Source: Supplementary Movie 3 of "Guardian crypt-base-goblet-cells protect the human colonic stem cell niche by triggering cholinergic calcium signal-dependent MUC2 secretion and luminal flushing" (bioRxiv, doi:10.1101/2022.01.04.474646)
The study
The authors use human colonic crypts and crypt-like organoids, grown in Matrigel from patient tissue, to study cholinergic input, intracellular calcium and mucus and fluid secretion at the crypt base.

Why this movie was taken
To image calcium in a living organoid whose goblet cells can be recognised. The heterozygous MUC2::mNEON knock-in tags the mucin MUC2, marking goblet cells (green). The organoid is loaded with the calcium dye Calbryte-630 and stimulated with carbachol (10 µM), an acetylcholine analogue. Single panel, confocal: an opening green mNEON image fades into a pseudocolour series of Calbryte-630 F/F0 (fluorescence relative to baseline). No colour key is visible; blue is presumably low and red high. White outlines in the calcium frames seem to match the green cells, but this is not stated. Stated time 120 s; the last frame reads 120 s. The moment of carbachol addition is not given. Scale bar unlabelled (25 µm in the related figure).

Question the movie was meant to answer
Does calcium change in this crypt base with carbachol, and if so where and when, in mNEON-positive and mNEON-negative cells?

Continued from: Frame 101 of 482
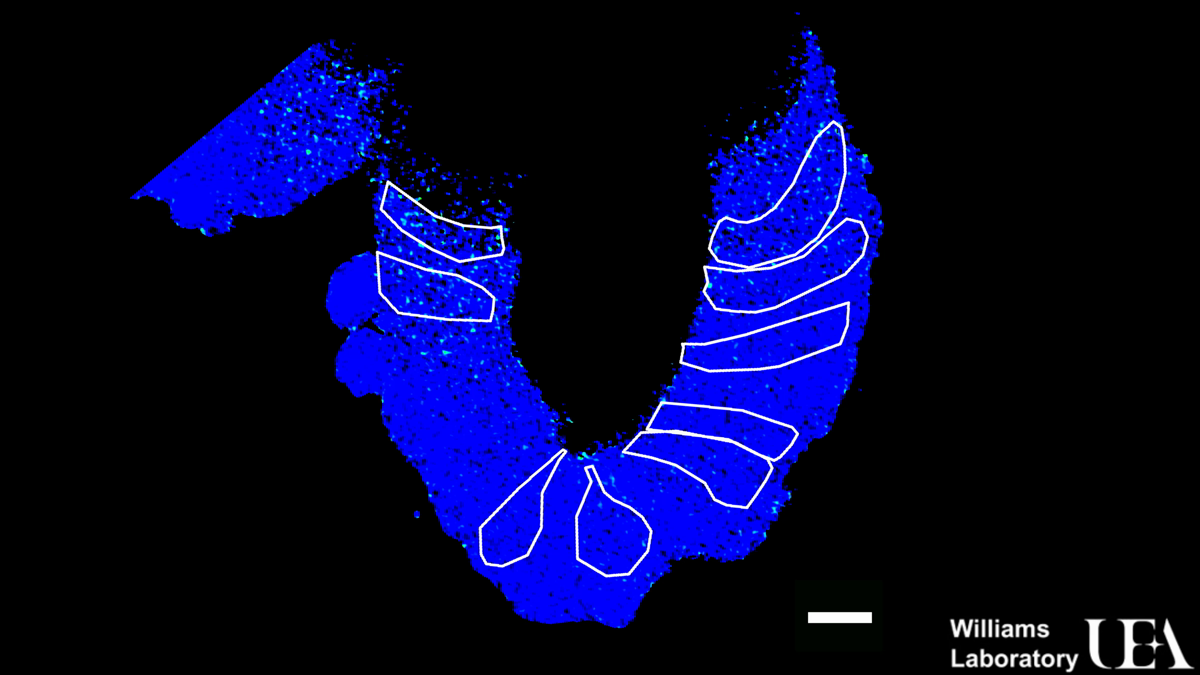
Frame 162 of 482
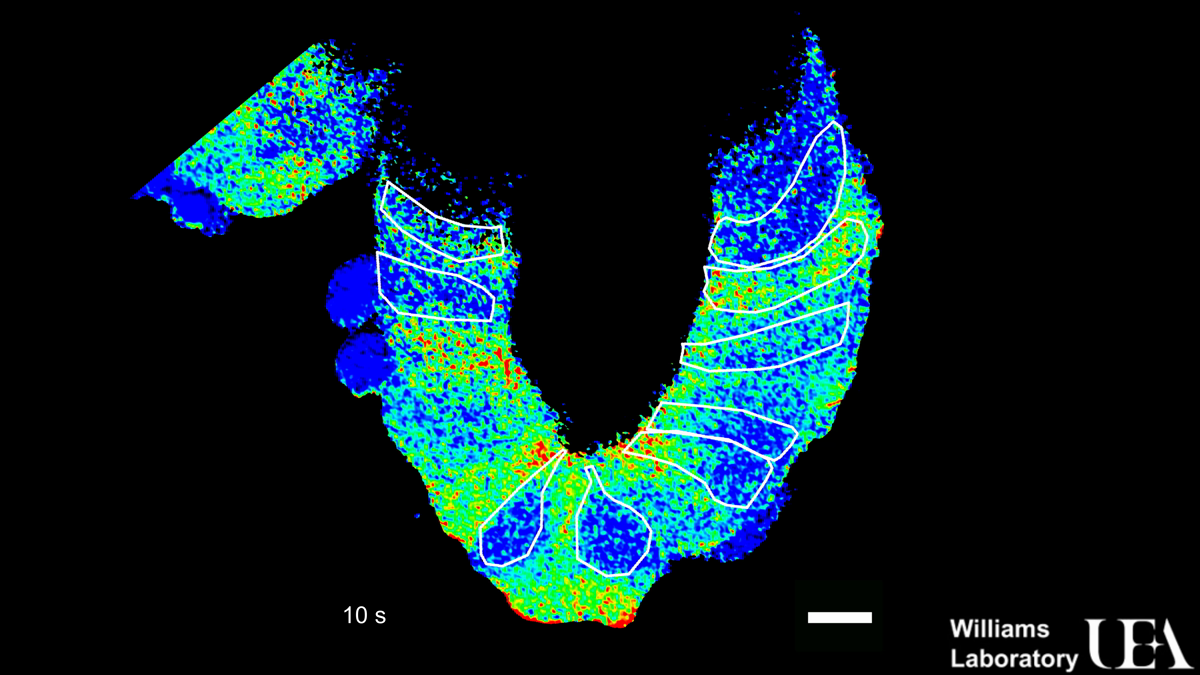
The epithelium has now mounted a calcium response, as expected if carbachol has arrived and IP3 is emptying stores, though the moment of addition is unmarked. Live images, about one per second, first show a few quiet seconds. At about 6 s Calbryte-630 F/F0 rises near the lumen in the narrow, unoutlined and mucin-poor strip between the two basal goblet cells, with fainter rises near the lumen along the sparsely labelled wall. By about 10 s the signal has reached the mNEON-negative tissue at the basal edge, while a band higher on that wall flares separately at 9 s, so the response starts at more than one site. This apical-to-basal order suggests release sites concentrated near the lumen, as in pancreatic acinar cells, where IP3 receptors cluster apically (PMC3504040).

Goblet cells follow. A goblet cell higher on the goblet-rich wall brightens from about 11 s and flares again at 16–17 s. The basal goblet cell on the sparsely labelled side fills briefly at about 13 s and falls back, so it lags but can respond. Its counterpart rises only faintly, and the abutting pair is bright mainly near the lumen. That difference could reflect weaker receptor coupling or little dye-accessible cytosol around the mucin. The rounded bodies outside the sparsely labelled wall stay low, so the rise is not a global imaging change. Mucin release cannot be read here.

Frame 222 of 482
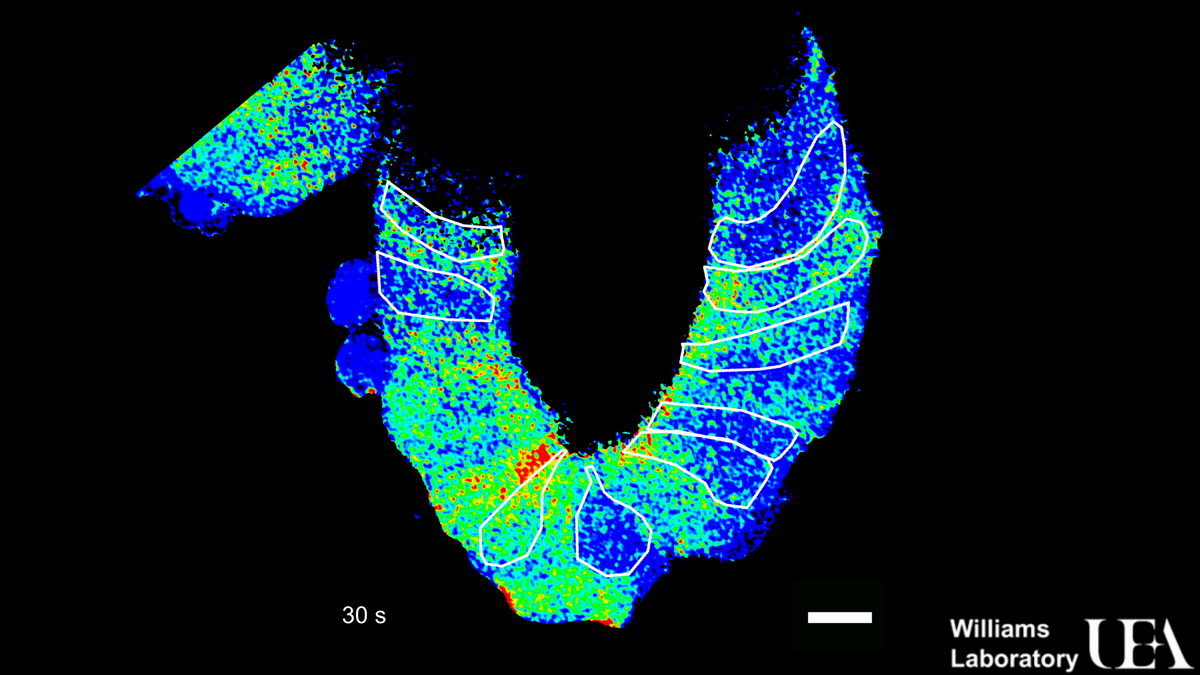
Individual cells are now firing repeated brief calcium bouts on top of a broad elevation, each at its own pace. The basal goblet cell on the sparsely labelled side fills through its body at about 20, 26, 31 and 37 s and falls back each time within a second or two. The responding goblet cell higher on the opposite wall flares about every 4–5 s, and an unoutlined band partway up the sparsely labelled wall does the same until about 31 s, then settles lower. That band reaches a small mucin patch at its lumenal end, so it may not be wholly mNEON-negative. Such regular recurrence fits cycles of IP3 receptor opening, inactivation and store refilling running separately in each cell, with calcium entry perhaps sustaining the elevation.

The other basal goblet cell is low most of the time, but its whole body lights for about one image at 19 s and again at 31 s. It therefore responds too, only rarely. This weakens mucin-limited dye access as the reason for its low level, since the dye can report from that cell when it fires. The crypt tip and the strip between the basal goblet cells stay raised.

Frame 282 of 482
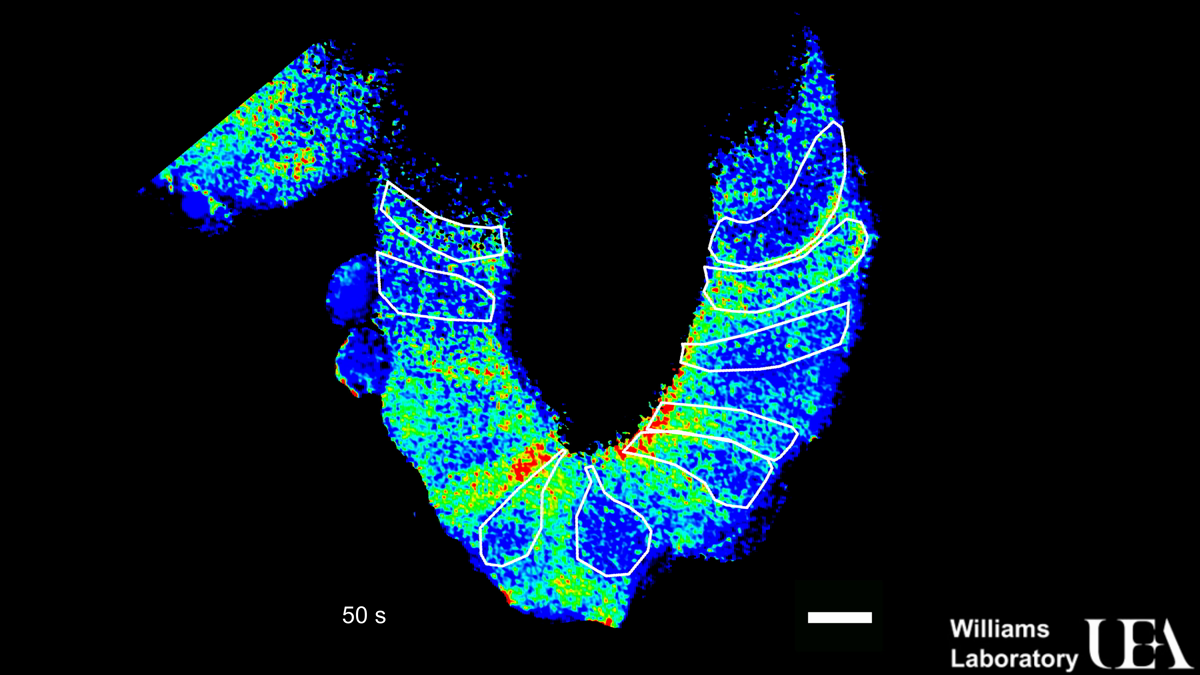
Several cells now oscillate at once, each confined to its own borders. The basal goblet cell on the sparsely labelled side keeps filling about every 5–6 s (37, 42, 48 and 53 s), and the goblet cell higher on the goblet-rich wall about every 4 s. The upper cell of the abutting pair joins in, its body brightening at about 39, 42, 46, 49, 53 and 57 s, with its partner rising weakly in step. The unoutlined region beside the basal goblet cell flickers about every 4 s near the lumen without ever clearing. Differing periods in adjoining cells suggest that each paces itself through IP3 receptor release, inactivation and refilling, rather than following one shared wave.

Within the goblet cells the lumenal part tends to rise ahead of the basal part by up to about a second, so each bout probably starts near the apical granules. The other basal goblet cell fires one more brief whole-body rise at 55 s and is otherwise low. The goblet-rich wall's lumenal edge strengthens progressively, but slight tissue movement, seen as a bright rim on one rounded body outside the opposite wall, may exaggerate edges.

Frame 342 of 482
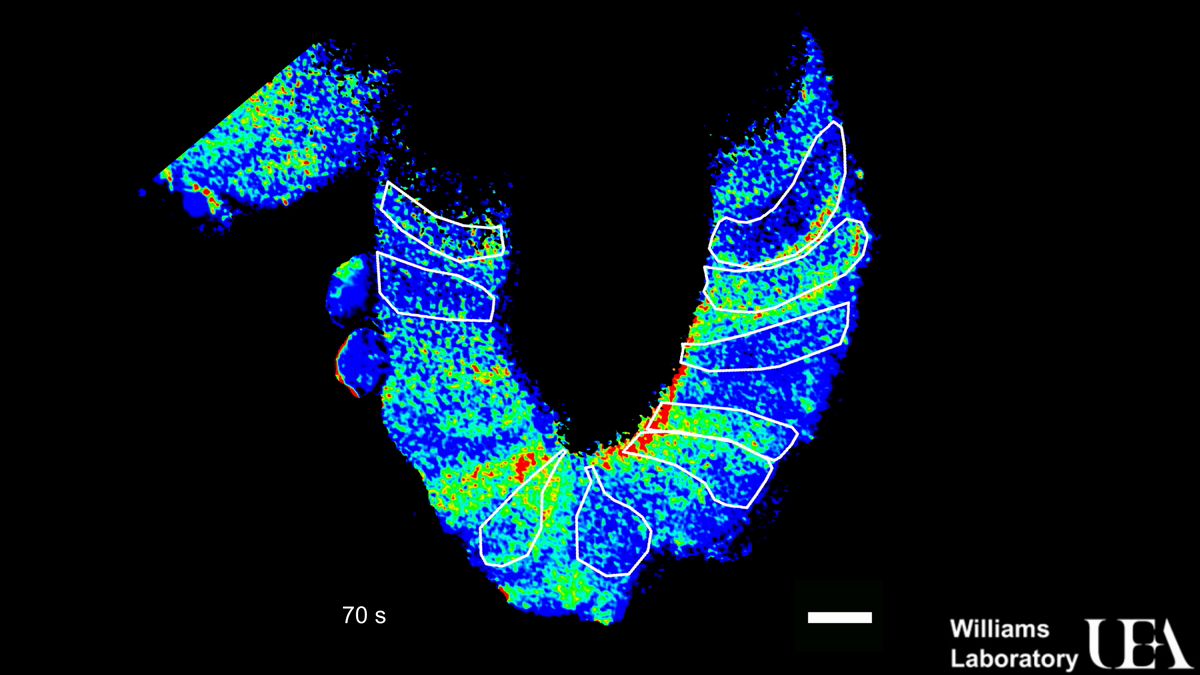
The cells keep cycling out of step while the background falls. The upper cell of the abutting pair is now the clearest oscillator, its body lighting about every 4 s (57, 61, 65, 69, 73 and 77 s) and returning low between bouts. The basal goblet cell on the sparsely labelled side continues at about every 5–6 s, filling most strongly at 76 s. The unoutlined region beside it flares about every 4 s, so these adjoining cells run at different rates and one does not simply trigger the other. IP3 receptor inactivation and store refilling probably pace each cell separately.

The other basal goblet cell fires one clear brief bout at 62 s. The upper cell's partner pulses weakly in step with it, which could be coupling or signal overlapping their shared border. The goblet cell higher on that wall still fluctuates, with smaller swings around a raised level.

The strip between the basal goblet cells and the crypt tip, which responded early, lose about half their signal while the region beside the basal goblet cell holds its level, so the decline is not uniform dye loss. The thin, intense lumenal rim may be partly tissue displacement, because rims also mark the rounded bodies outside the other wall and the goblet-rich wall's basal edge begins to fade.

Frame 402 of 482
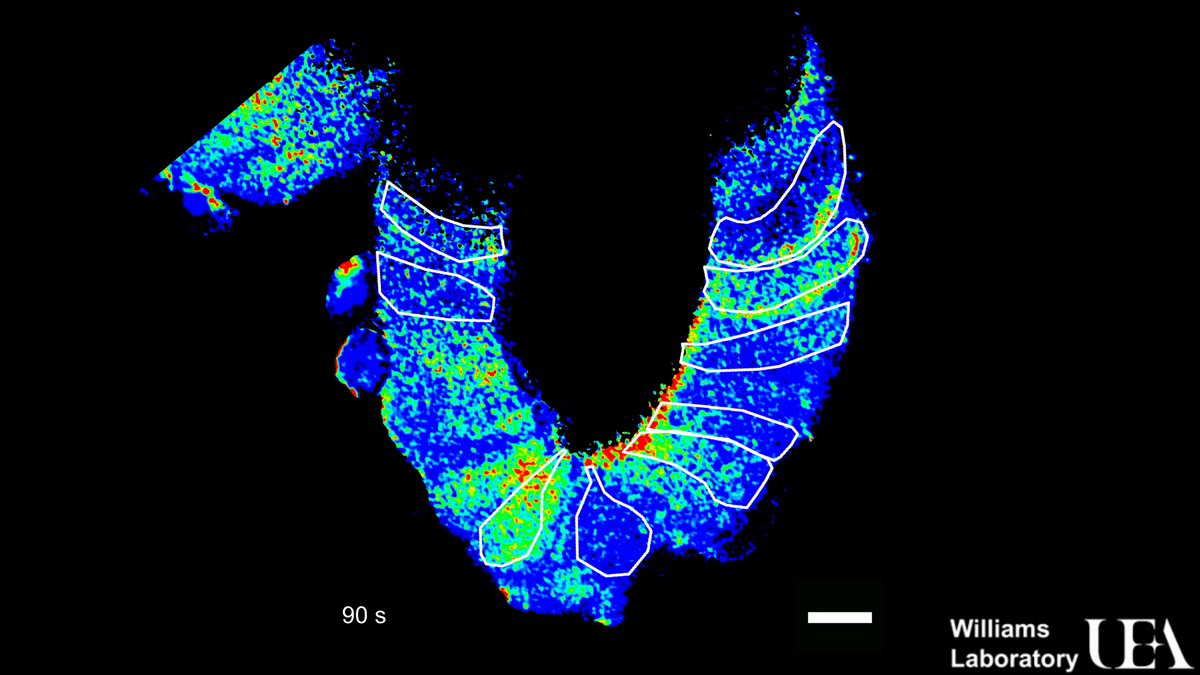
The basal goblet cell on the sparsely labelled side keeps its rhythm, filling to near its basal end at about 82, 87, 92 and 97 s, with each bout lasting only a second or two. Stores are probably releasing and refilling every 5 s or so, and the level between bouts has crept up, perhaps as calcium entry adds to release. The unoutlined region beside it flares on its own schedule. Flares sometimes precede a goblet bout, but over this stretch they show no fixed order, so a signal passing between the two cells is not required.

The upper cell of the abutting pair continues at about every 4 s until about 93 s and then weakens, while its partner still pulses modestly. The goblet cell higher up stays raised with small swings. The other basal goblet cell is low apart from a faint brief rise at about 95 s, so two goblet cells at the same depth differ in how often they fire. The lumenal rim persists while cell bodies fluctuate, consistent with some contribution from displacement; granule fusion remains unseen.

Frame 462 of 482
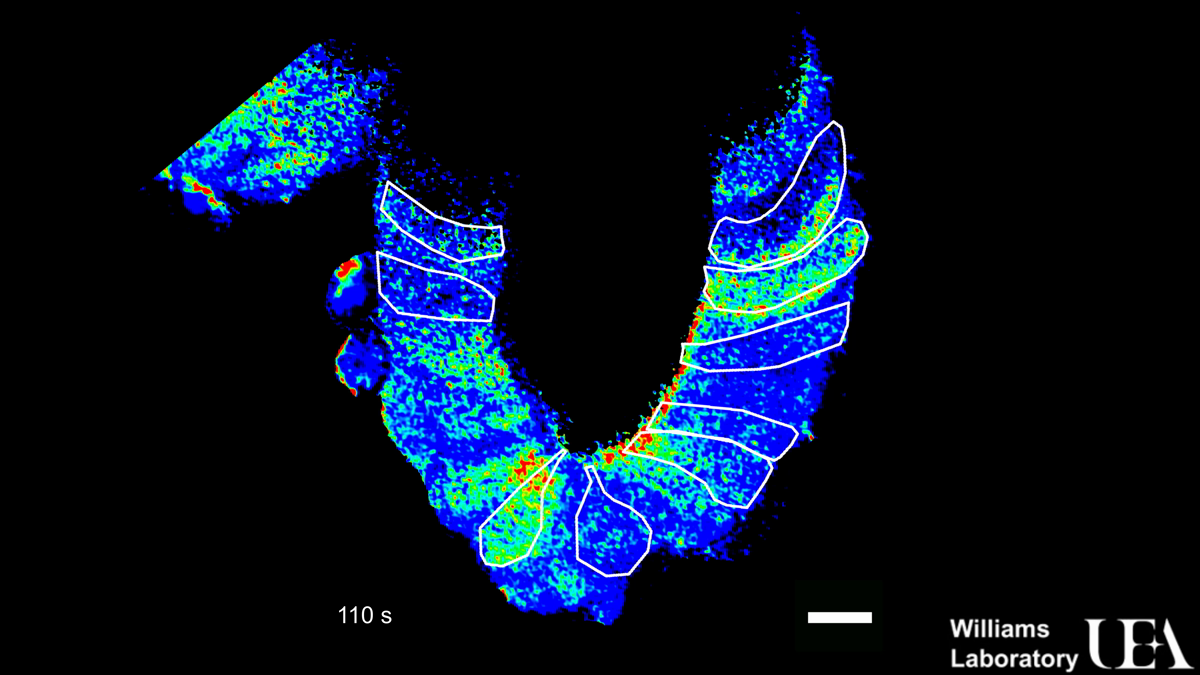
The basal goblet cell on the sparsely labelled side goes on firing brief bouts, at about 101, 107, 111 and 116 s, so stores release and refill roughly every 5 s. Its unoutlined neighbour now runs at a similar period and its lumenal flares, at about 99–100, 104, 110 and 114 s, come about 1–3 s before the goblet bouts. That order could reflect a signal passing through gap junctions or paracrine messengers. It is no stronger than two independent oscillators of similar period would give, and the neighbour's lumenal part overlaps mNEON that spills beyond the goblet outline, so it is not securely mNEON-negative.

The goblet cell higher on the opposite wall stays raised, its swings now damped, so goblet cells differ in response pattern as well as timing. The upper cell of the abutting pair has stopped its strong cycling and settles low. The other basal goblet cell fires one clear whole-body bout at about 101 s, in the same second as the first basal cell, then falls silent. The strip between them and the crypt tip have lost most of their early signal.

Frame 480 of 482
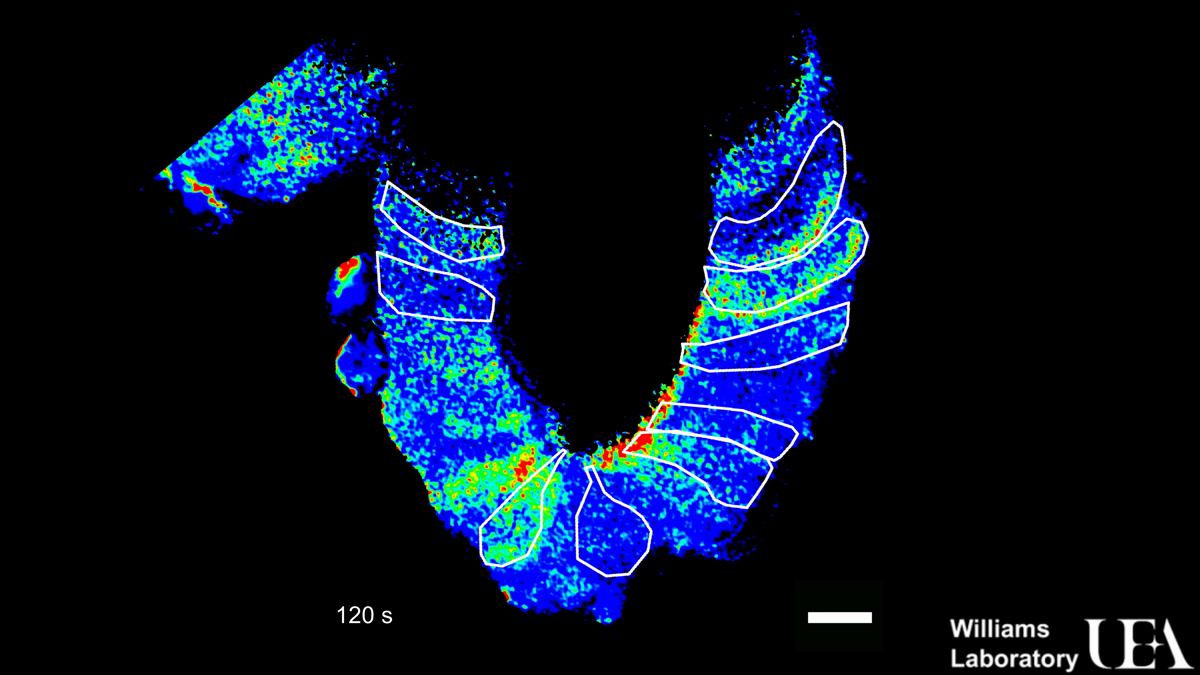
The basal goblet cell on the sparsely labelled side completes one more calcium bout before the recording ends. After its 116 s peak its body subsides while the unoutlined neighbour's lumenal hotspot strengthens; the body then refills intensely at about 121 s and falls partway again. This repeats the neighbour-then-goblet order, but the hotspot never fully clears, so signal passing remains only a possibility. The 5 s interval matches its earlier bouts, which means the rhythm has held through the response.

The raised goblet cell on the opposite wall stays high, probably with calcium entry helping sustain it, while the other basal goblet cell and much of the abutting pair stay low. The strip and crypt tip, which responded early, are now close to their starting level, whereas the region beside the oscillating goblet cell remains near its maximum. Calcium therefore rises in goblet cells and in mNEON-negative tissue, with cell-specific timing and duration, and parts of the base had not returned to baseline by the end. Whether these rises released mucin or fluid is not shown.

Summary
This colonic crypt base is a single epithelial layer in which MUC2-storing goblet cells sit among mNEON-negative neighbours. In such epithelia, muscarinic receptors generate IP3, stores release calcium, and calcium can drive mucin exocytosis and fluid secretion.

The starting map was one held image, followed by a few quiet live seconds. At about 6 s calcium rose near the lumen in the mucin-poor strip between the basal goblet cells. It reached the basal edge by about 10 s and spread over most of both walls, with separate starts higher up. Goblet cells followed from about 11–13 s. Cells then fired brief bouts at their own pace on a broad elevation. The basal goblet cell on the sparsely labelled side fired about every 5–6 s from 13 s to the end, and the upper cell of the abutting pair about every 4 s until about 93 s. A goblet cell higher on that wall cycled every 4–5 s, then damped onto a raised level. The other basal goblet cell fired only a few brief bouts. The strip and crypt tip decayed almost to baseline. Store release and refilling, with calcium entry, probably explain this pattern, but no secretion was shown.

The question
Largely answered for where and when. Calcium rises in both mNEON-positive cells and mNEON-negative tissue. Against the starting map (frame 101), frame 162 covers the onset, first seen near the lumen in the mucin-poor strip, with goblet cells lagging by several seconds. Frames 222–480 cover repeated goblet cell bouts alongside flickering neighbours. Goblet cells differ in rate: one basal cell fires about twenty times, the other about six.

The cause and latency are not established, because carbachol addition is unmarked, the quiet live series lasts only about 5 s, and there is no vehicle or muscarinic block. Some mNEON-bearing tissue is unoutlined, including the lumenal parts of the region beside the oscillating basal goblet cell and of the band higher on that wall, so those signals are not securely mNEON-negative. The crypt tip clearly is.

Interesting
1. Adjoining cells oscillate at different rates: between 50 and 90 s the neighbour flares about every 4 s while the basal goblet cell fires about every 5.5 s. Only near the end do the periods converge, the neighbour then leading by 1–3 s, no more than independent oscillators could give. Confidence in separate pacemakers is fair, in signal passing low. Images come once a second, so faster imaging, single-cell IP3 uncaging, and gap-junction or purinergic block would test it.

2. The two basal goblet cells differ in how often they fire, not in whether they can. The rarely firing cell lights through its whole body at about 19, 31, 55, 62 and 101 s, with a fainter rise at 95 s, which argues against dye access as the full explanation. Receptor level, maturity or store content may differ. Lower and higher carbachol doses, ionomycin at the end, then M3 receptor staining of the same cells, would separate these.

3. Late bright rims mark the goblet-rich wall's lumenal edge but the sparsely labelled wall's basal edge, and the same-facing edges of the outer bodies, while the goblet-rich wall's basal edge fades inward by about a third of the scale bar. This suggests the organoid shifted sideways, so I trust the lumenal rim less as apical calcium; bouts that fill a cell are safer. Displacement is likely, but whether it is drift, a focus change or cell shrinkage is unknown. A ratiometric sensor with a membrane marker, and vehicle or atropine controls, would tell.

